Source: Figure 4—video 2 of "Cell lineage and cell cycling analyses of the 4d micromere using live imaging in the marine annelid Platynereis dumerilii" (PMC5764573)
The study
The authors use long-term confocal live imaging and a cell cycle reporter to follow single cells descended from 4d, whose first division gives the left and right mesoblasts (ML and MR).

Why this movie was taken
It is one of a series from the same embryo (Sample A), each highlighting one branch of the ML lineage; here 3ml, a daughter from ML's third division. The D quadrant was injected at the four-cell stage with mRNAs for HistoneH2A-mCherry (nuclei), mVenus-Cdt1(aa1-147) (nuclear cell cycle reporter) and EGFP-caax (membranes), all apparently shown in grey. Spots were placed by hand on nuclei: blue/cyan, ML lineage; yellow, 3ml and its descendants; orange, some MR-lineage cells; pink, putative primordial germ cells. Single panel, posterior view, dorsal probably up. Imaging began about 8 h after fertilization, about every 10 min for 12 h, warmer than 18°C. Clock shows elapsed h:min:s; scale bar 20 µm. No yellow is visible in the first or last usable frame, so the match rests on file name and caption.

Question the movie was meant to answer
What do 3ml and its descendants do over time, and where are they relative to the other marked cells?

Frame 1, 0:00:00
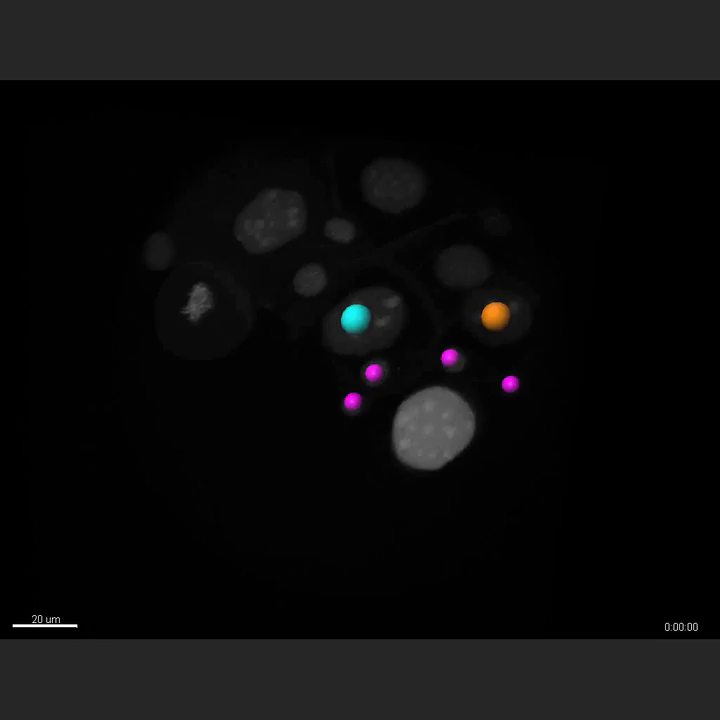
In *Platynereis*, the spiral-cleaving embryo sets aside one cell, 4d, whose first division gives the left and right mesoblasts, ML and MR. In this lineage, each mesoblast then divides asymmetrically, first budding off tiny putative germ cell precursors and then behaving like a stem cell that yields mesodermal daughters. Tracking spots mark these fates here, while H2A-mCherry shows chromatin and mVenus-Cdt1 reports cell cycle state through its degradation. Because both apparently share one grey channel, nuclear brightness alone cannot give the phase. The movie asks when 3ml is born, how it divides and where its descendants settle.

The embryo is already past the germline divisions: four putative germ cell precursors sit in pairs beside ML and MR, their nuclei only about a third as wide as ML's. This fits each mesoblast having completed two very unequal divisions. ML has a large, rounded interphase nucleus with dense chromatin patches, and MR's marked nucleus lies across the presumed midline. No 3ml is marked, so ML has probably yet to make its third division.

The large, bright nucleus nearby probably belongs to the 4D macromere. A rounded cell with condensed chromosomes is in mitosis; it and the other unmarked cells are probably 2d-derived ectoderm, so neighbouring cells are not all dividing in step.

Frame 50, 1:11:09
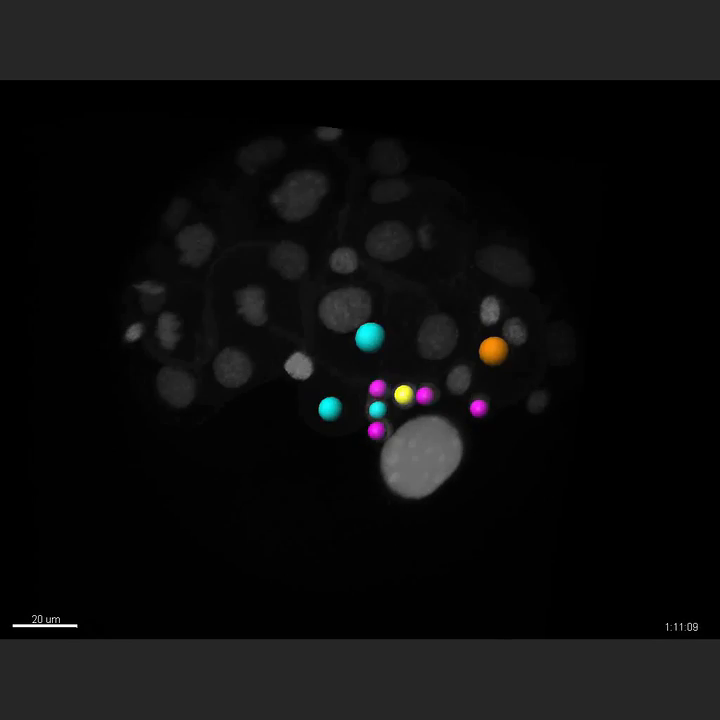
ML has now entered a rapid run of stem cell-like divisions, and 3ml is the first product: it is marked by about 10 minutes, so ML was probably already near the end of its cycle at the start. A second small ML daughter, presumably 4ml, is marked by 48 minutes, and a third, probably 5ml, by 71 minutes. Between births, ML's large, patchy nucleus reappears around its marker, consistent with re-formation after each mitosis. The third daughter's larger marker, farther out on ML's side, hints at a less unequal division.

3ml itself stays a single small cell near the midline, between the left and right putative germ cell precursors and beside presumed 4D. None of those four precursors gains a marked daughter either, so 3ml is cycling more slowly than ML or is paused; the shared grey signal cannot tell which. Meanwhile, presumed ectodermal cells repeatedly condense their chromosomes and nuclei multiply around the lineage, while 4D keeps its intact interphase nucleus.

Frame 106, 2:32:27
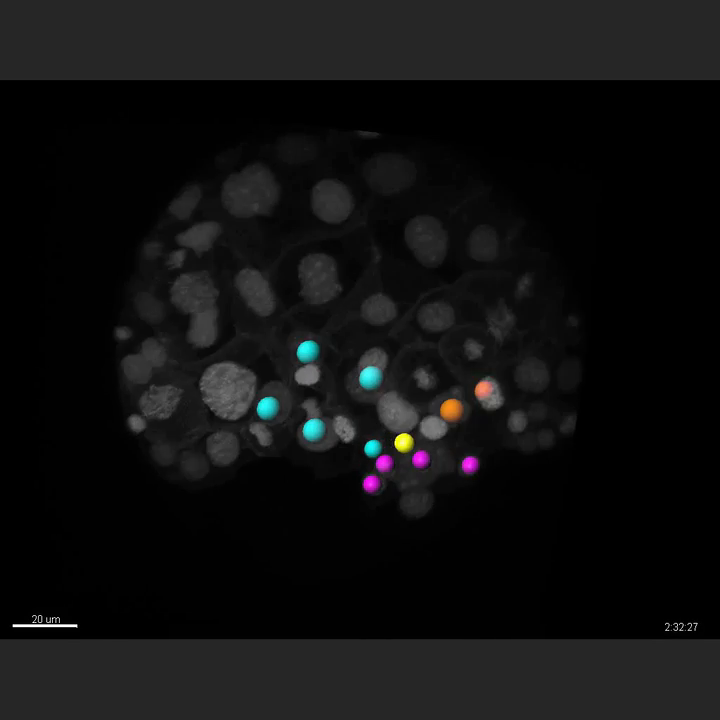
ML keeps budding off daughters while 3ml stays undivided. A fourth marked daughter, probably 6ml, appears by 1:52 on ML's outer side. By 2:32 ML's territory holds another pair, each with a similar, smaller marker than ML's before, which suggests a more equal division. MR also gains a second marked cell between 2:18 and 2:32, so the two mesoblasts are probably keeping nearly the same schedule across the midline.

3ml and 4ml each remain a single small cell, as do all four putative germ cell precursors. These now gather on 3ml's far side from the mesoblasts, leaving 3ml at the boundary between germline candidates and mesoderm. Neighbour movements could explain this as well as active migration.

Presumed 4D finally divides: its huge nucleus persists to 1:52, condensed chromosomes lie in a diffusely bright cell at 2:03, consistent with nuclear envelope breakdown, and much smaller nuclei follow. 3ml's quiescence therefore contrasts with mitosis all around it.

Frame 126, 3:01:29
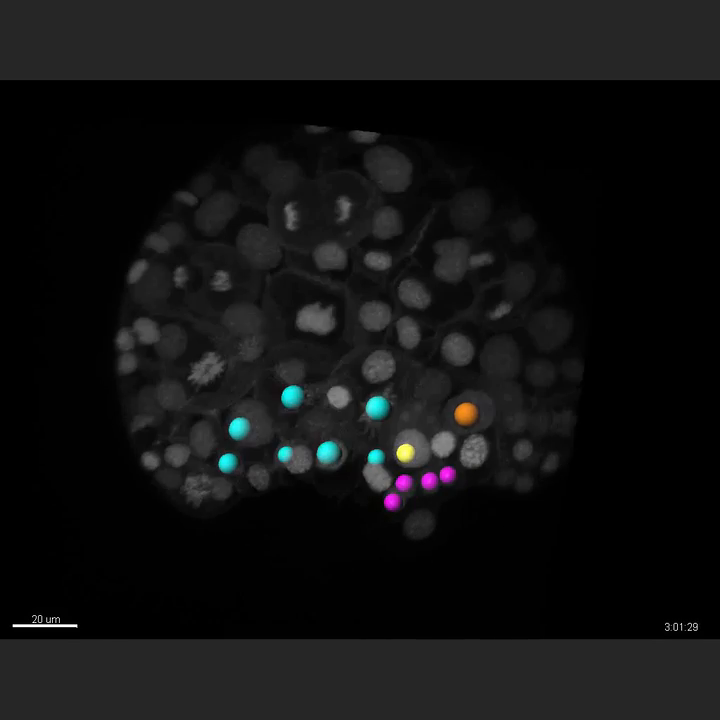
The ML lineage now expands on two fronts, as ML's larger daughters divide and ML itself enters mitosis again, while 3ml remains one undivided cell. Companion traces of this embryo identify the players. By 2:41 the outermost cell, 6ml, has become a pair, about 50 minutes after its birth. 5ml, nearer the midline, shows condensed chromosomes around its marker at 2:55. By 3:01, about 110 minutes after its birth, it has given a large-marked cell and a small-marked sister on its outer side, so this division is probably unequal. The cell above 3ml is ML: it was in interphase at 2:55 but now has ragged condensed chromatin, consistent with mitotic entry. 5ml and 6ml therefore cycle faster than the smaller 3ml and 4ml, which might inherit less cytoplasm or be held in a longer interphase.

The four putative germ cell precursors are still undivided. The outlying one closes on the others, so they form a tighter group beside 3ml. MR's second marker disappears after 2:41, more likely because tracking stopped than because the cell died. Presumed ectodermal cells keep dividing out of step.

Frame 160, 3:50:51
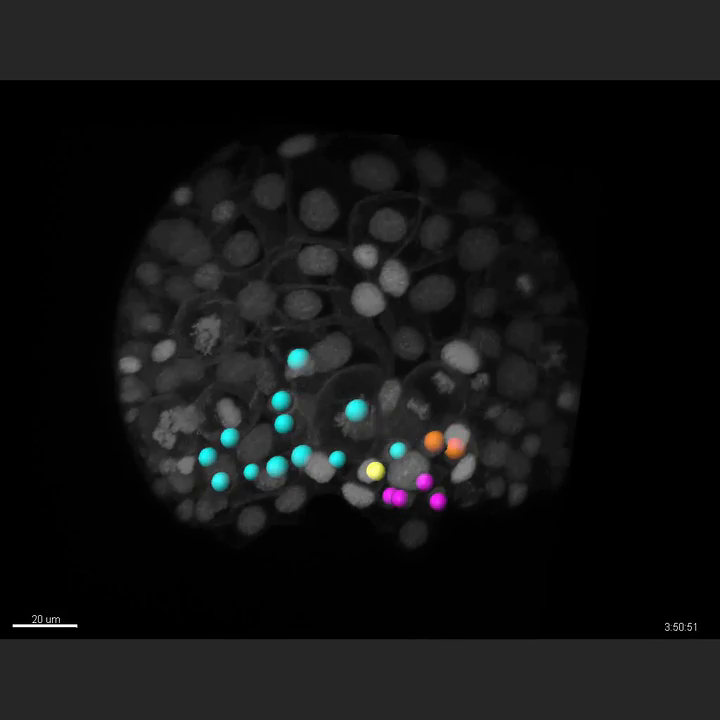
ML makes its most revealing division, splitting into a large cell and a small one, while 3ml is still one cell. ML, in mitosis at 3:01, has by 3:10 given a large dorsal daughter and a small daughter that lies beside 3ml, toward the midline and the putative germ cell precursors. Companion traces of this embryo name the small cell 8ML, the continuing ML line, and the large one, by exclusion, 8ml. Size is therefore misleading: the big cell is the one leaving the line. Other work assigns 8ML to the mesodermal posterior growth zone [PMC8477482], so this division probably parts a growth zone founder from a precursor of mesoderm. 8ml has rounded and condensed its chromosomes again at 3:50, only about 40 minutes after birth, whereas 8ML stays single.

The marked cells besides 3ml go from seven to twelve. 7ml divides by 3:10, a 6ml daughter by about 3:33, and 5ml and 7ml descendants add one each by 3:50; 4ml, like 3ml, remains one cell. Across the midline, a rounded, unmarked cell separates its chromosomes at 3:50, perhaps the right-side counterpart of 8ml nearly in step. A second MR-side marker returns by 3:10, through division or resumed tracking.

3ml now lies farther toward ML's side, with 8ML closer to the midline. Its shift could be passive, as neighbours divide and rearrange. The four putative germ cell precursors also regroup without dividing.

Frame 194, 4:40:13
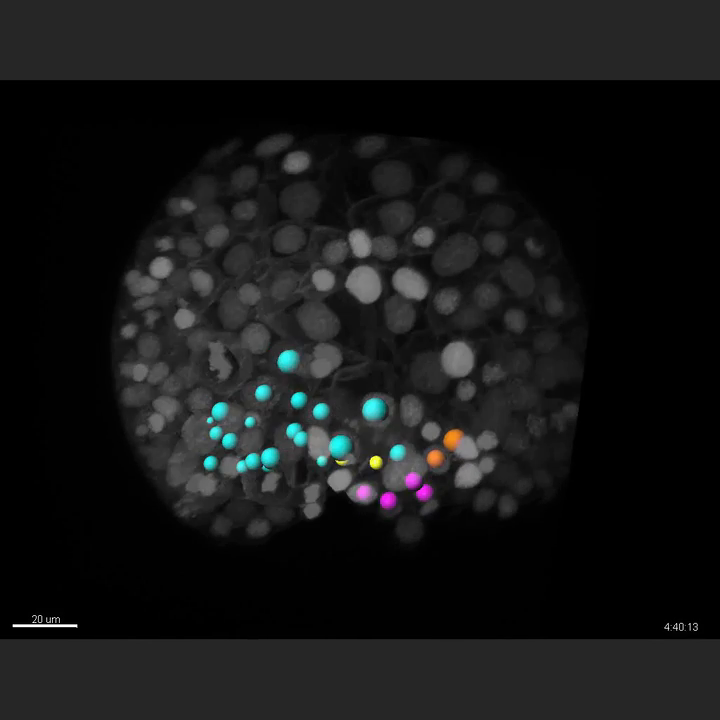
3ml finally divides, showing that it was cycling slowly rather than permanently arrested: one cell at 4:14 becomes two by 4:22. Its cycle therefore lasted about four hours, against roughly 30 to 50 minutes for ML's successive births earlier. 4ml divides between the same two time points, after about 3 h 40 min, so both of the small early daughters share a long first cycle. Whether the delay was in G1 or G2 remains unresolved. The 3ml daughters lie side by side, one toward ML's flank and one toward the midline, close to the putative germ cell precursors. The midline daughter's smaller marker hints at an unequal division, but marker size is weak evidence.

The large cell 8ml now behaves like a fast blast cell. It produces a small outer daughter by 4:02, has condensed chromosomes at 4:31, and by 4:40 has another, larger-marked daughter between itself and the outer 3ml cell, which suggests a less unequal division. Its small sister 8ML stays single beside the germ cell precursors, so rapid cycling has passed to the cell leaving the ML line. Outer daughters also divide, taking the ML-side clone from 12 to about 20 cells besides 3ml's pair, packed more densely on its flank.

All four putative germ cell precursors remain undivided but spread toward ML's side, perhaps carried by neighbours. Presumed ectodermal cells continue dividing out of step.

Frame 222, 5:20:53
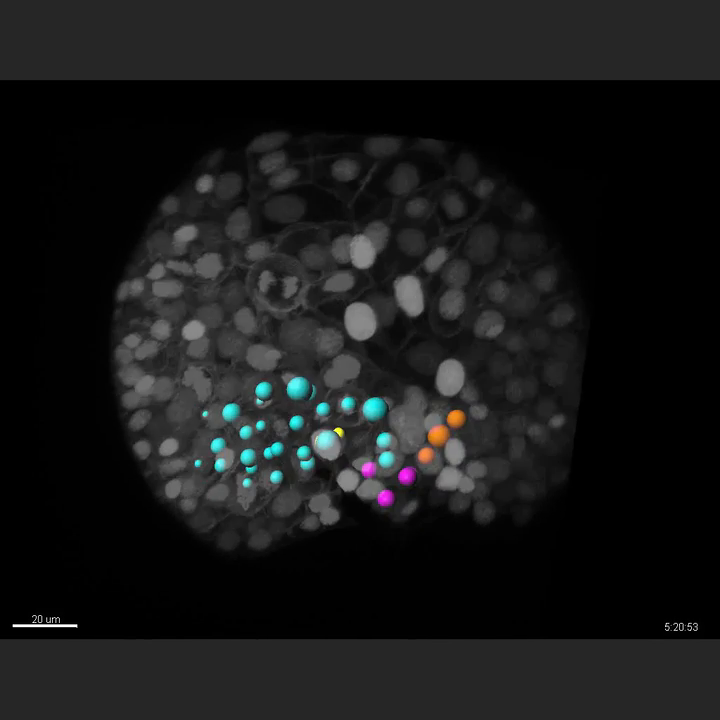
3ml's daughters remain a pair while the rest of ML's clone keeps dividing. Neither 3ml cell visibly divides, so the slow cycle may persist, although 40 minutes is too short to show it. By 5:00 both lie close together beside the daughter that 8ml produced at 4:40. At 5:20 one is clear and the other is hidden behind that cell; a side view of the same embryo shows both. The pair now sits farther from the putative germ cell precursors, among other ML descendants. Active migration or displacement by neighbours could cause this.

8ml keeps its fast rhythm. Its nucleus is in interphase at 5:00 and ragged with condensed chromatin at 5:12, and by 5:20 a new marked cell lies between it and 8ML, most likely its third daughter, about 40 minutes after the second. 8ML itself stays single beside the germ cell precursors, more than two hours after its birth, so it is now a slowly cycling cell. The clone grows from about 20 to 26 visible marked cells, and its large dorsal cell gains a partner by 5:20. MR's marked group reaches three by 4:51.

The precursors show no added cells; the fourth is probably hidden at 5:20. Presumed ectodermal cells remain mitotically active, one large rounded cell separating its chromosomes.

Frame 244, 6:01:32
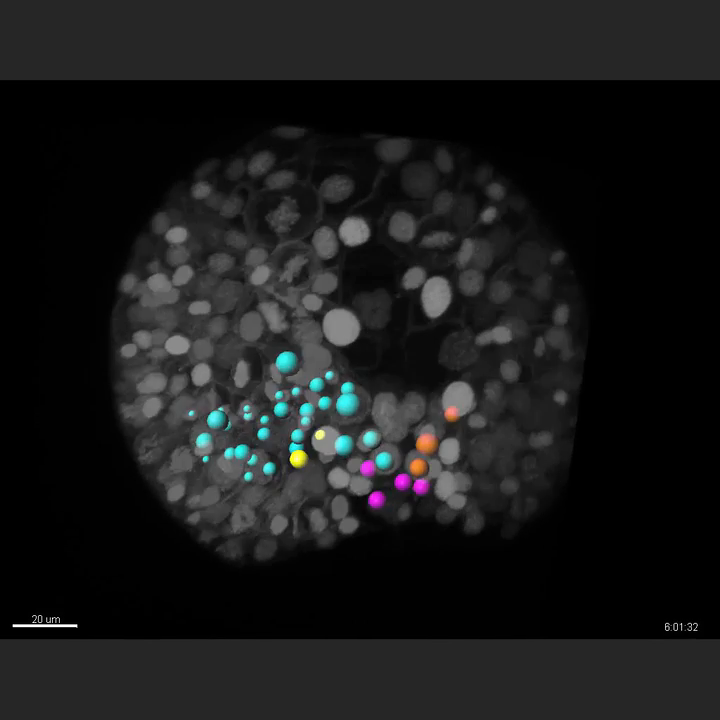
3ml's daughters are still a pair about 100 minutes after the division, already at least twice the presumed ML cycle, which supports a persistently slow cycle. Both are clear again by 5:41, confirming that one was hidden: the large ML daughter that covered it now lies on the midline side of the pair. The outer 3ml cell carries a much larger marker than its sister, strengthening the case for unequal division. The pair sits among ML descendants, with the outer cell roughly 20 µm in projection from the nearest putative germ cell precursor. Neighbour rearrangement explains this as well as active migration.

The ML clone grows more modestly, from about 26 to 30 visible marked cells, many with small markers, consistent with cleavage into smaller cells without much growth.

The fourth germ cell precursor reappears by 5:35, so all four persist undivided near the midline, while MR's group stays at three. Presumed ectodermal cells dorsally still enter mitosis, with condensed chromosomes in rounded cells.

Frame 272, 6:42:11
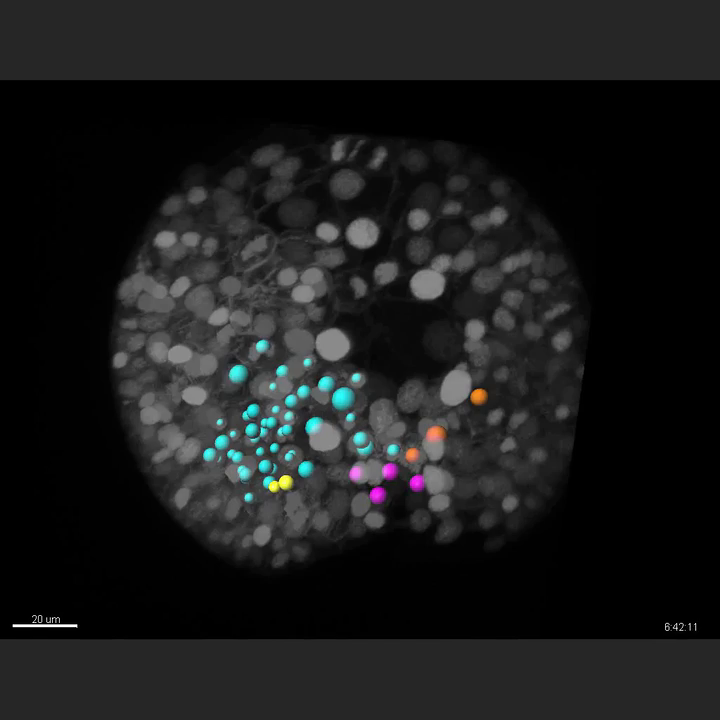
One of 3ml's daughters divides again, about 110 minutes after its birth, so this branch has shortened its cycle from roughly four hours. The larger-marked outer cell is single at 6:07, and by 6:13 two marked cells lie where it was, while its small-marked sister stays undivided. The larger sister dividing first fits an unequal inheritance of cytoplasm or cell cycle regulators. My earlier reading of a persistently slow cycle therefore needs softening: it is still slower than ML's early rhythm, but not fixed.

All three 3ml cells are marked through 6:27, but only two remain from 6:33, the new sisters. The small one is missing from a side view of the same embryo too, so its tracking probably ended rather than it being hidden; nothing shows it dying. The visible pair now lies at the ventral edge of ML's clone, still apart from the germ cell precursors, and in side view it has moved deeper, away from the posterior surface.

8ML, the continuing ML line, divides by 6:42, about three and a half hours after its birth at 3:10. Its two daughters lie beside the germ cell precursors, the smaller-marked one toward the midline, which hints at another unequal division. This slow pace contrasts with ML's births every 30 to 50 minutes earlier. ML's clone grows from about 30 to 40 visible cells, its large dorsal cell gaining a smaller-marked partner by 6:42. The four precursors remain undivided, while presumed dorsal ectodermal cells align metaphase chromosomes at 6:21.

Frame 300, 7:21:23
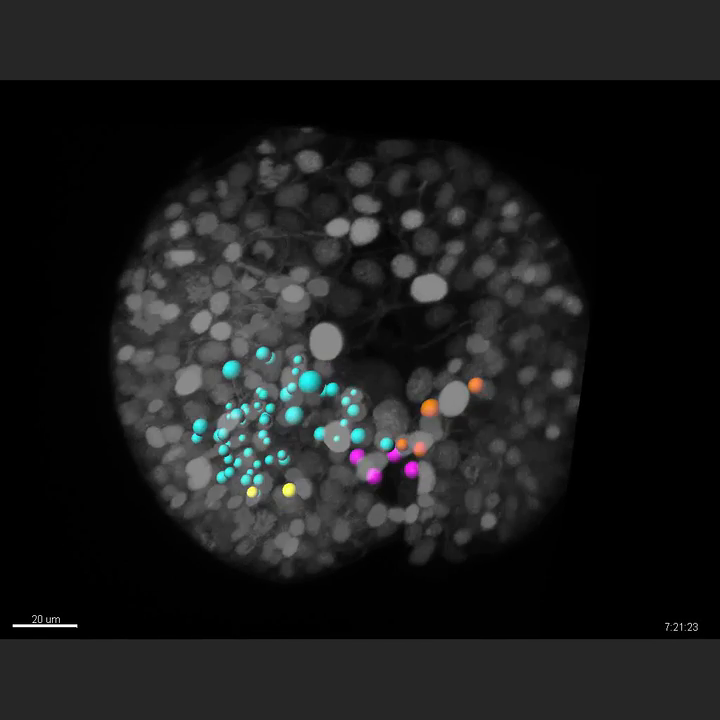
3ml's visible descendants are moving apart rather than dividing again. In posterior projection the two marked cells stay nearly touching through 7:09, then lie roughly 11 µm apart by 7:21, one under the outer clone and the other toward the midline. The jump is partly a change of orientation: a side view of the same embryo shows them already separated in depth, and combining the views, their spacing rises only from about 10 to 13 µm. Neither view shows a third 3ml cell, so these are almost certainly the two sisters from the last division. They stay along the ventral edge of ML's clone, farther anterior than the germ cell precursors.

ML's clone rises from about 40 to 50 visible cells, most with small markers. Cells near the dorsal midline contribute: two visible at 6:53 become a group of four by 7:14. The large cell 8ml shifts outward, leaving small-marked cells on its midline side.

MR's marked group rises from three to four by 6:53, when the small cell beside the germ cell precursors becomes a pair. This comes within about 10 minutes of the 8ML division on the left, so that cell is probably the right-side counterpart, keeping nearly the same schedule. The germ cell precursors still number four. The germline candidates thus remain quiescent between two growing mesodermal territories, perhaps the forming mesodermal bands.

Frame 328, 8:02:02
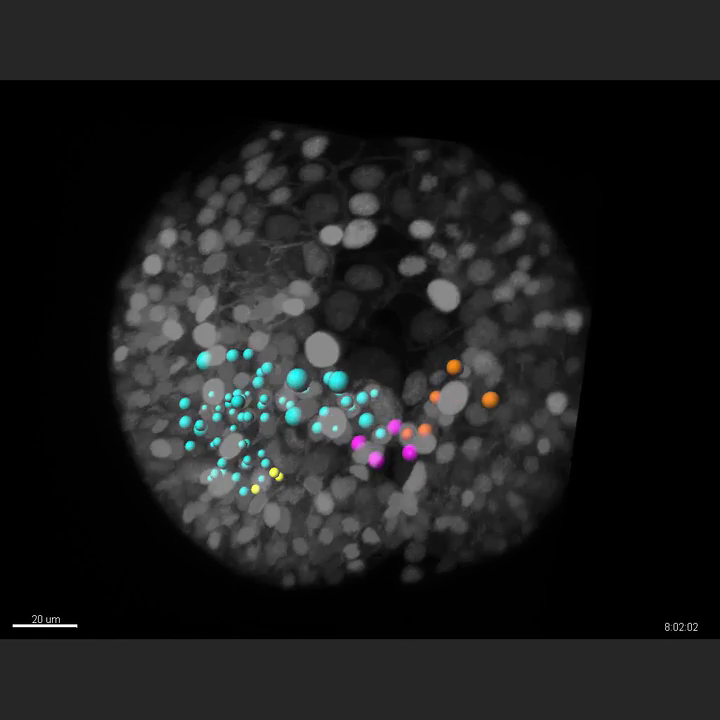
3ml's branch divides again. The two visible cells persist through 7:41, and by 7:50 two smaller-marked cells lie where the midline-side one was. Both companion views had shown only two 3ml cells since 6:33, so a division is much likelier than the return of a hidden cell, and the cycle is then about 100 minutes, similar to the one before it. The new sisters nearly touch in posterior projection, but a side view shows one lying roughly 11 µm deeper than the other, toward the posterior. The three visible cells stay at the ventral edge of ML's clone. They span only about 9 µm in projection but about 16 µm once depth is included, so the branch is still spread out rather than regrouping.

By 7:33 ML's region near the dorsal midline has two large-marked cells where one stood, consistent with a more equal division. The rest of the clone holds at about 50 visible cells, so growth slows or new cells are hidden.

Between 7:53 and 8:02 a large MR cell is replaced by a larger- and a smaller-marked one, probably an unequal division, giving five. The four germ cell precursors remain undivided between the two mesodermal territories, with the smaller 8ML daughter now among them.

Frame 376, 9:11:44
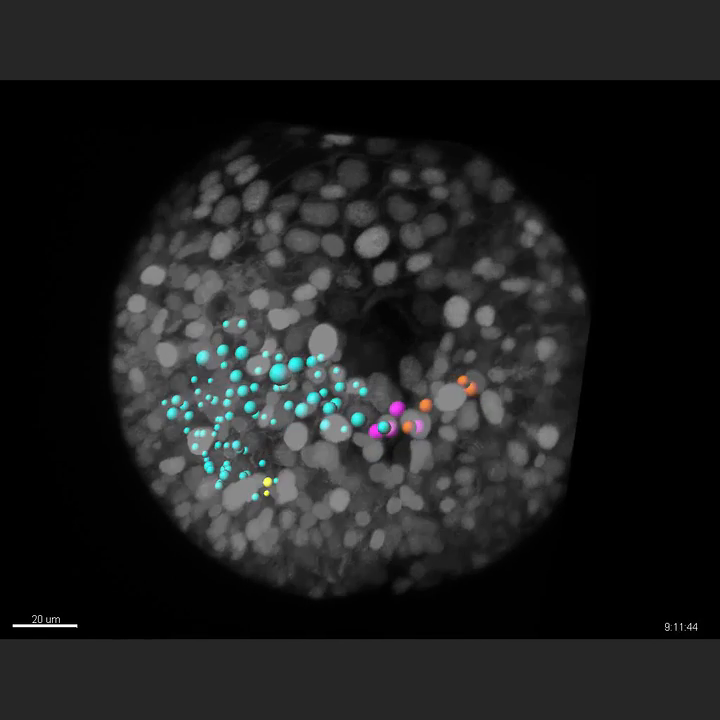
3ml's branch pauses again: none of its cells visibly divides over 70 minutes, while the rest of ML's clone grows. Three 3ml cells are clear at 8:13, but only two from about 8:31 on. The third could be hidden or untracked; nothing shows it dying. They remain at the clone's ventral edge next to 4ml and 5ml descendants, so no migration toward the midline is evident.

ML's clone rises from about 50 to roughly 75 visible cells, so the earlier plateau was temporary. Its two large dorsal cells give way to one large cell among medium-sized ones, consistent with continued cleavage, and the clone forms an arc from flank to midline, probably the left mesodermal band. MR's large outer marker disappears after 8:48, leaving four or five markers.

The four germ cell precursors stay undivided but draw together around the smaller daughter of 8ML, with its larger sister just to the left; some now lie behind other nuclei, perhaps because they sink inward. Because 8ML is assigned to the mesodermal posterior growth zone [PMC8477482], the germline candidates are probably gathering with future somatic stem cells. Large dorsal cells, probably ectodermal, have condensed chromosomes at 8:13.

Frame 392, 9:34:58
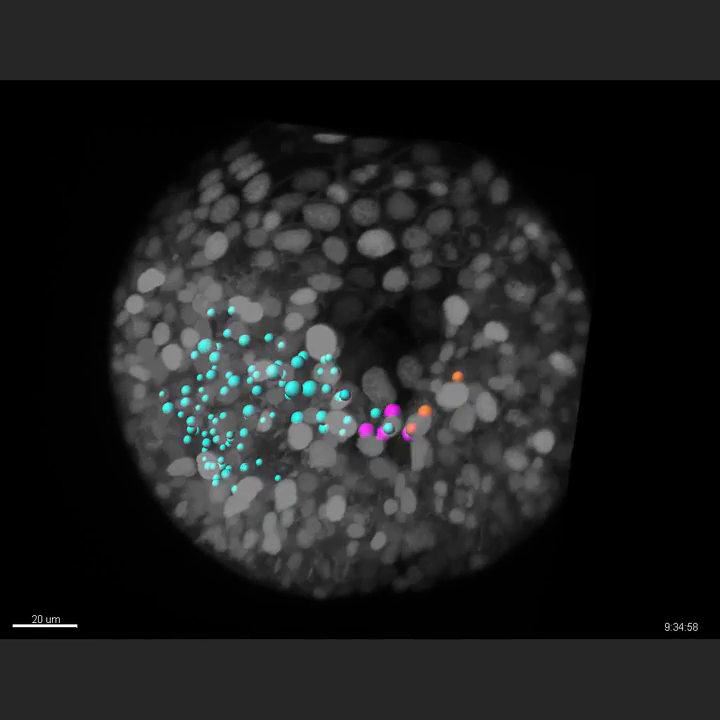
3ml's branch drops out of the record without another visible division. Its two cells persist to 9:23, their spacing rising from about 3.5 to 6.5 µm in projection, and both markers are gone by 9:34. A 4ml descendant that lay beside them is still marked, so the clone's ventral tip has not sunk from view. The 3ml cells vanish from a side view at the same moment, so their tracking almost certainly ended; no fragmenting nuclei point to death.

8ML's line divides again: by 9:23 its larger daughter, next to the germ cell precursors, has become two, about two hours forty minutes after its own birth. One of the new cells joins the smaller 8ML daughter among the precursors and the other stays just to the left, making three. This stays slow beside ML's early births, as a reserve of growth zone cells might be.

ML's large dorsal cell has by 9:23 given way to similar, smaller-marked cells, consistent with a more equal division. The clone holds at roughly 75 visible cells.

All four precursors remain undivided at the midline. MR's outer pair falls to one marker, leaving three. Presumed dorsal ectoderm still divides, with clumped chromosomes in rounded cells.

